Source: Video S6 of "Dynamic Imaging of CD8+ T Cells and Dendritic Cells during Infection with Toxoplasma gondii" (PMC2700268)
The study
The authors use 2-photon microscopy of explanted, perfused mouse lymph nodes, kept at 37°C, to follow CD8+ T cells and dendritic cells (DCs) during infection with the parasite Toxoplasma gondii.

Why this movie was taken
It is part of a time series on T cell-DC contacts. CD11c-YFP mice, whose DCs express YFP, received OT1-GFP T cells, which recognise an ovalbumin peptide, and were infected intraperitoneally with PruOVA, a Toxoplasma strain secreting ovalbumin. This is day 3 after infection. Single panel, 3D view of a 30 µm stack. The colours are not stated for this movie; green is most likely the GFP T cells and yellow-orange the YFP DCs. Parasites are not stated to be labelled here. The printed clock (hh:mm:ss) runs from 0 to 15 min over 21 frames, so about 45 s apart if evenly spaced. No scale bar; the exact lymph node is not stated for this movie (mesenteric nodes were generally imaged).

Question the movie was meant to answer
Do the T cells contact DCs at this stage of infection, and how long does each contact last?

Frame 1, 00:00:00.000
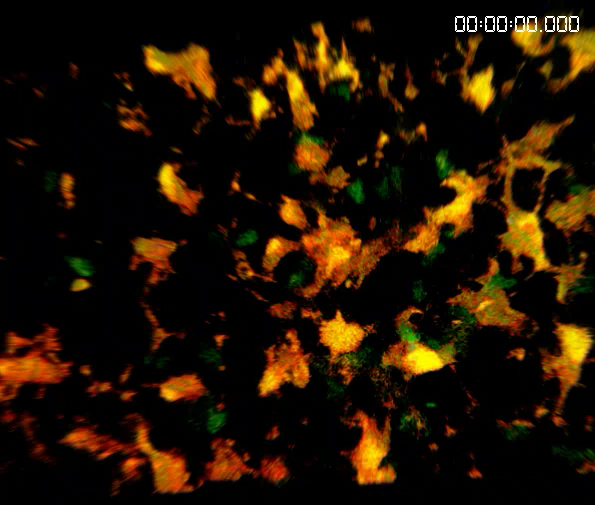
This is the cell network in which a CD8+ T cell response is started and sustained in an infected lymph node. YFP marks the dendritic cells (DCs), which can display peptides on MHC class I. The small GFP cells are most likely OT1 T cells, whose receptor recognises an ovalbumin peptide on H-2Kb. The parasite secretes ovalbumin, so a DC that is infected or has taken up antigen could engage them. In other lymph node studies, T cells scan DCs in contacts of minutes, while strong antigen recognition can hold them for much longer, before they detach and divide. By day 3 antigen has had time to arrive, so the question is whether contacts are still long or already brief.

The DCs form a loose meshwork of irregular bodies and branching processes, some looping around dark spaces that are probably packed with unlabelled lymphocytes. Many T cells lie against DCs: one sits between a bright DC body and its curved process, and another is tucked against a broad, spread DC. Others appear free of any labelled DC. Contact therefore looks common, although overlap in depth could mimic some of it. One time point cannot separate stable engagement from a passing touch, and unlabelled parasites leave open which DCs carry antigen.

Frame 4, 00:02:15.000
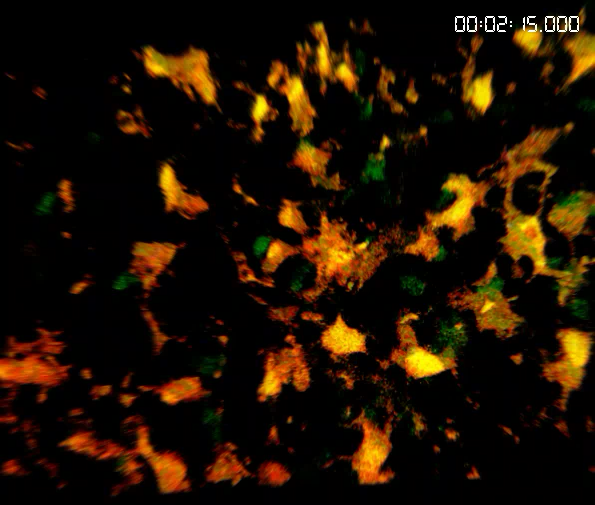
The T cells are crawling while the DC network stays largely in place, so most new contacts come from T cell movement. One T cell leaves a small DC fragment, crosses the gap and reaches the edge of a broader DC within the 2¼ minutes. Another slides from the tip of a large DC into the notch of its curved body, a third closes on a small DC near the central cluster, and one of a neighbouring pair crawls up to an isolated small YFP fragment, touching it from about 1:30. This fits T cells scanning one DC surface after another.

Not all are moving on. The T cell on the broad, spread DC and the one in a dark pocket of the central DC cluster both hold their places, so contacts there last at least this long. Adhesion through LFA-1 and ICAM-1, perhaps with antigen recognition, could hold them, but a crowded niche could too. The T cell signal between the bright DC and its process fades, while signal beside the same DC becomes more distinct; this could be one cell shifting position or different cells.

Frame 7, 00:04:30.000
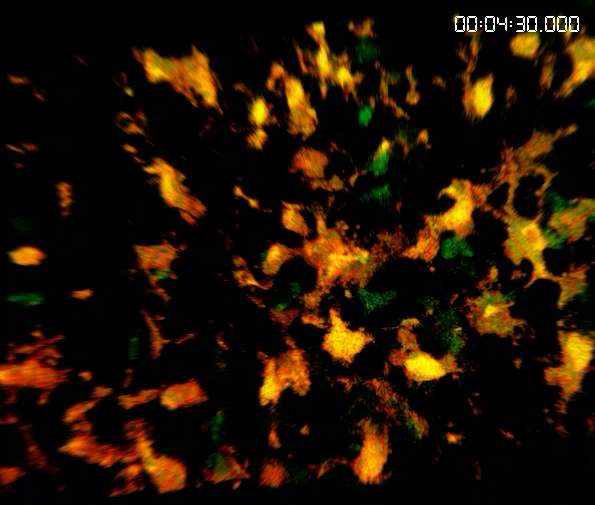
The T cells keep changing partners, and some contacts last only a few minutes. The T cell in the notch of the curved DC swells into view at 3:00, then has almost gone by 4:30. The one on the broad, star-shaped DC, which seemed to be holding, fades at 3:00 and has almost gone by 3:45, but T cell signal reappears along that DC's upper edge at 4:30, so the cell may only have sunk behind it. Another T cell remains in contact but travels, crawling beneath a flat DC from one side to the other, as if sampling its surface without a stop signal strong enough to arrest it.

Other T cells move between DCs. One elongates as it crosses the dark gap toward the central cluster, and the T cell in that cluster's pocket shifts to the lower rim. Two are candidates for longer engagement: a T cell below the curved DC stays and spreads, and T cell signal cupped beside the bright DC with the curved process is still there after 4½ minutes.

The DCs are not wholly static: a rounded DC comes into view, probably from another depth, and others extend processes that could widen their reach.

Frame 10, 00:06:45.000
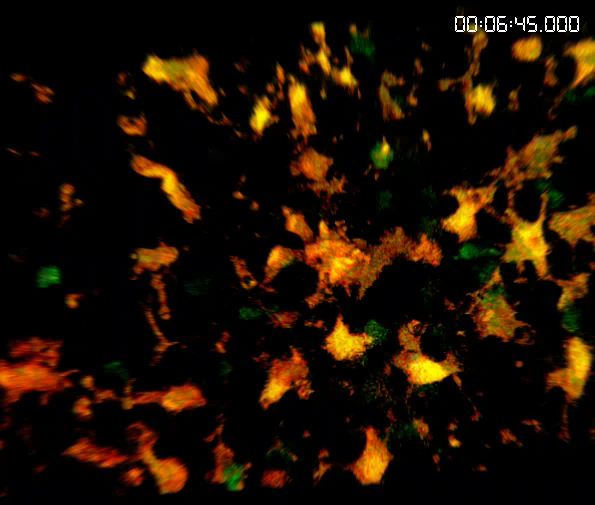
Even a T cell that pauses on a DC appears to be released within minutes, so scanning still dominates. The T cell below the curved DC, my candidate for longer engagement, stays rounded against it until about 6:00, then stretches toward the neighbouring branched DC and opens a gap behind it. That polarised shape suggests resumed crawling, perhaps because antigen signalling was too weak to hold it. By 6:45 a second, fainter T cell body lies just below it, at the tip of the star-shaped DC. The other candidate, cupped beside the bright DC with the curved process, is gone by 6:00, and the T cell beneath the flat DC comes out on the far side and has left by 6:00, after about 3 minutes. The T cell that had headed for the central cluster turns away and docks against the compact bright DC below by 6:00, remaining there at 6:45.

Longer contacts may coexist with these: one T cell keeps its small YFP-bright cap throughout and rounds up, although the cap could be DC debris or overlap in depth. A clear patch of T cell signal also returns to the star-shaped DC from 5:15, either the hidden cell or a newcomer.

The DCs remodel more slowly: the curved DC's bridge to the central cluster breaks, while the bright DC with the curved process extends a thin new one.

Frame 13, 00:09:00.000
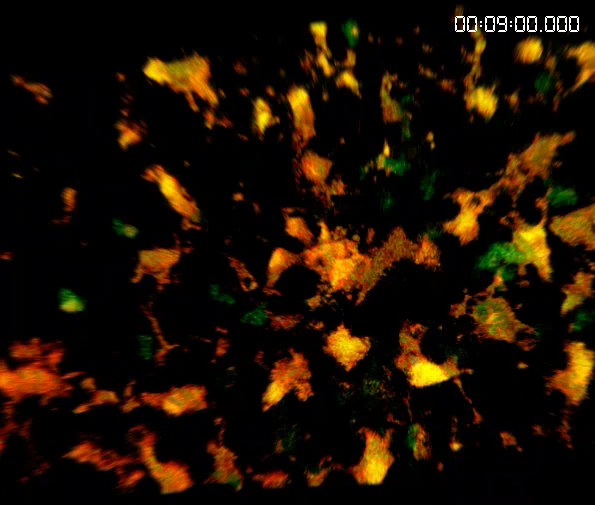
The T cell that stretched away from the curved DC was changing partners: it reaches the branched DC by 7:30 with its rear trailing, then shortens against it at 8:15. The second T cell body, which lay near the star-shaped DC's tip at 6:45, merges with its lower side from 7:30, so the broad GFP mass spread against the branched DC at 9:00 probably holds two T cells and cannot be read as one cell flattening into a strong adhesion. At 1½ minutes or so, neither contact is old enough to call stable.

Elsewhere, a T cell lying free of DCs crawls to a small YFP fragment, touches it by 8:15 and overlaps it by 9:00. The T cell docked on the compact bright DC fades from 7:30 and is gone by 9:00, so its visible contact lasted only 2 to 3 minutes, unless it slipped behind the DC.

The T cell with the YFP cap slides sideways and flattens while the cap stays put, so the cap is probably a separate DC process or fragment. It still touches it after about 7½ minutes, a long contact candidate. So is the T cell signal on the star-shaped DC, which persists while shifting from the upper rim onto the body, as if a cell were crawling over it.

The star-shaped DC extends a side process, widening its reach, while one arm of the branched DC's loop breaks by 8:15.

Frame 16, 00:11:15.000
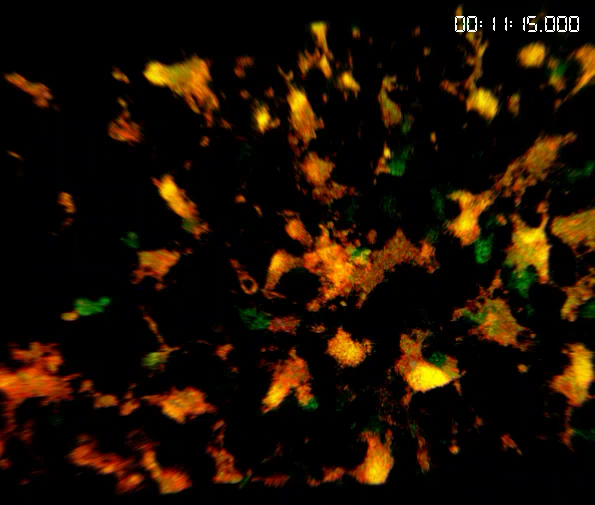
The branched DC is hosting more than one T cell, and scanning includes departures as well as arrivals. The broad GFP mass there resolves into two similar-sized bodies by 10:30: one pulls away and already abuts the curved DC's lower tip, and the other slides to the branched DC's underside and remains in contact. Division is possible, but two bodies were already distinguishable at 6:45, so two overlapping cells parting is simpler.

Another T cell reaches the junction of a thin DC process by 10:30 and is still there at 11:15. The T cell that overlapped a small YFP fragment elongates away, leaving the fragment at its rear, so that contact has lasted about 3 minutes. The formerly YFP-capped T cell remains beside its fragment, now a contact of almost 10 minutes, though without a fixed contact face. The star-shaped DC also keeps its T cell signal.

T cell signal reappears in the notch of the bright DC with the curved process, faintly at 10:30 and clearly at 11:15, about 5 minutes after the previous T cell there disappeared; a returning cell or a newcomer would look the same. This DC's thin process shortens or breaks, suggesting its reach is transient.

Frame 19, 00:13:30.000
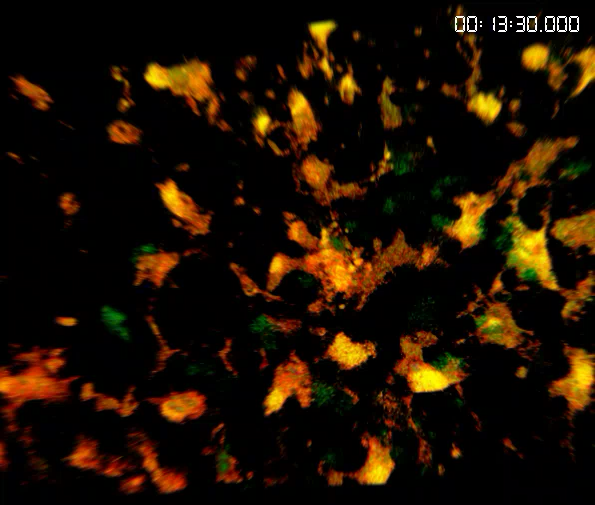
The T cells are still circulating through short contacts, and one DC can lose and regain partners within minutes. The T cell that left the branched DC lies stretched along the curved DC's flank by 12:00 and is pressed thin there at 13:30. Its former partner stays on the branched DC's underside, about 3 minutes so far, while T cell signal builds at that DC's upper shoulder, from a newcomer or a cell rising from depth. At 13:30 another T cell comes up against the curved DC's notch, so this DC, too, may be touched by two at once.

Departures continue. The T cell that overlapped a YFP fragment is clearly apart from it from 12:00, so that contact lasted between 3 and 4½ minutes. The one at the thin process junction is gone by 13:30, after 2–3 minutes.

The formerly YFP-capped T cell dims, and a narrow gap opens at 12:45 but closes again by 13:30. It is thus still beside its fragment after 12 minutes, probably probing it loosely rather than held at a fixed synapse. T cell signal on the star-shaped DC persists as well.

The branched DC's upward process meets the elongated DC above by 12:45, apparently rebuilding the loop arm lost earlier and with it a scanning surface.

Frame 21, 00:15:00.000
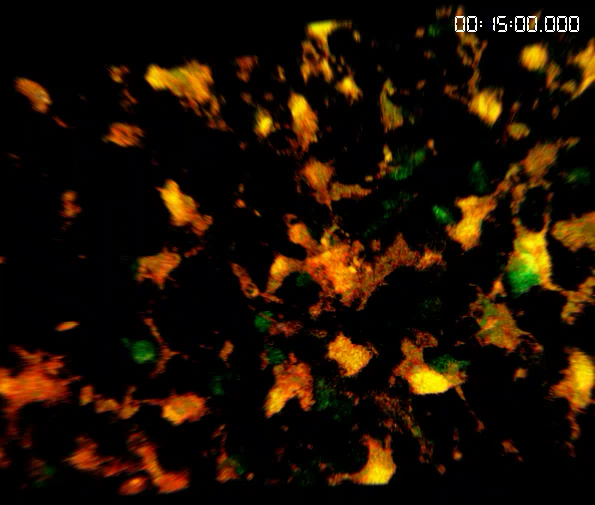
The T cells are still trading partners as the movie ends. The T cell that left the YFP fragment stretches, crawls and rounds up beside a thin DC process by 15:00, perhaps pausing to probe it. The T cell pressed along the curved DC's flank is gone by 15:00, after at least 2¼ minutes there, while another stays at the same DC's notch and rounds up. On the branched DC, T cell signal leaves the upper shoulder while a large, bright body fills the underside. The shoulder cell may have slid down to join the resident, or the resident may have risen from depth, so that contact probably lasts more than 4 minutes but may not be one cell's. Signal in the bright DC's notch persists, about 4 minutes since it reappeared.

Longer associations coexist: the formerly YFP-capped T cell still touches its fragment after about 13½ minutes, and the star-shaped DC keeps T cell signal, though perhaps not one cell's.

At day 3, then, contacts are common but many last only minutes. In the same study's 36-hour recording most T cells stay rounded and in place for 15 minutes, so these cells are freer. That fits T cells already past a stable priming phase, though weak or scarce antigen would look similar, and 15 minutes cuts off any longer contacts.

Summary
In this infected lymph node, motile GFP T cells (most likely OT1) search a slower DC network that can display parasite-derived ovalbumin. At 0:00 many T cells already lie against DCs. By 4:30 several have changed position or partner, and one crawls beneath a flat DC, leaving it by 6:00. From 6:00 a T cell that had paused below the curved DC stretches away, and it reaches the branched DC by 7:30, where a second T cell body, distinct at 6:45, merges with it. The two part by 10:30. One stays on the underside, while the other lies along the curved DC's flank by 12:00 and is gone from there by 15:00. A large, bright body occupies the branched DC's underside at 15:00, perhaps including another cell.

The DCs mostly hold their places relative to one another but remodel their processes: the curved DC's bridge to the central cluster breaks by 6:00, and the bright DC with the curved process extends a transient thin process. T cells therefore supply most of the searching, and DCs the surface.

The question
Yes, T cells appear to contact DCs at day 3, repeatedly and often for only minutes. The movie answers the duration part only partly. Contacts beneath the flat DC (2:15 to before 6:00), on the compact bright DC (about 6:00 to before 9:00), on a small YFP fragment (8:15 to before 12:00), at the thin process junction (10:30 to before 13:30) and along the curved DC's flank (12:00 to before 15:00) lasted roughly 2 to 4 minutes. Longer candidates are the bright DC with the curved process (0:00 to about 5:00, and again from about 11:00 to the end), the branched DC's underside (10:30 to the end), the star-shaped DC (T cell signal throughout, except for a near loss at 3:45) and one T cell that stays at its YFP fragment from 1:30 to the end, about 13½ minutes, apart from a brief gap at 12:45.

In the same study's 36-hour recording most T cells hold their places: after 3 minutes about half of the T cell signal still overlaps its earlier position, against about one seventh here. This supports freer movement at day 3 and fits the shift from stable binding to short contacts described in other priming studies (PMC6579912). The timing is not universal: in influenza, CD8+ T cell contacts with sessile DCs had lengthened to about 10 minutes by day 3 (PMC3606384). Overlap in depth, cells hidden behind DCs and swapped identities blur these times, and 15 minutes is shorter than the 20 minutes that some studies require for a stable conjugate (PMC6682365). Antigen dependence is untested here.

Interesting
1. The branched DC hosts successive and apparently simultaneous T cells (7:30–15:00). It might present more antigen or chemokine, or simply stand on a busy route. I am fairly sure of the repeated visits, not of the cause. Labelled parasites and co-transferred T cells that cannot recognise ovalbumin would test this.

2. T cells linger beside small YFP fragments. One stays for about 13½ minutes while sliding around its fragment, and another leaves a fragment after 3 to 4½ minutes and crawls on to a thin DC process by 15:00. The fragments could be process tips, debris from dying DCs or, less likely for ones left behind, membrane taken up by T cells. I am fairly sure of the proximity and unsure of the fragments' identity. Deeper stacks, a death marker and a membrane dye would help.

3. DC processes form and break within minutes: one arm of the branched DC's loop is lost by 8:15, links again to the DC above by 12:45, and thins once more by 15:00. This could renew the surface T cells scan or reflect crowding by moving lymphocytes. A slow drift of the whole field, about one T cell width in 15 minutes, also leaves open that thin processes slipped out of the stack. I am moderately sure of the remodelling. Comparing uninfected nodes, or perturbing DC actin, would test its source and its effect on contact rate.

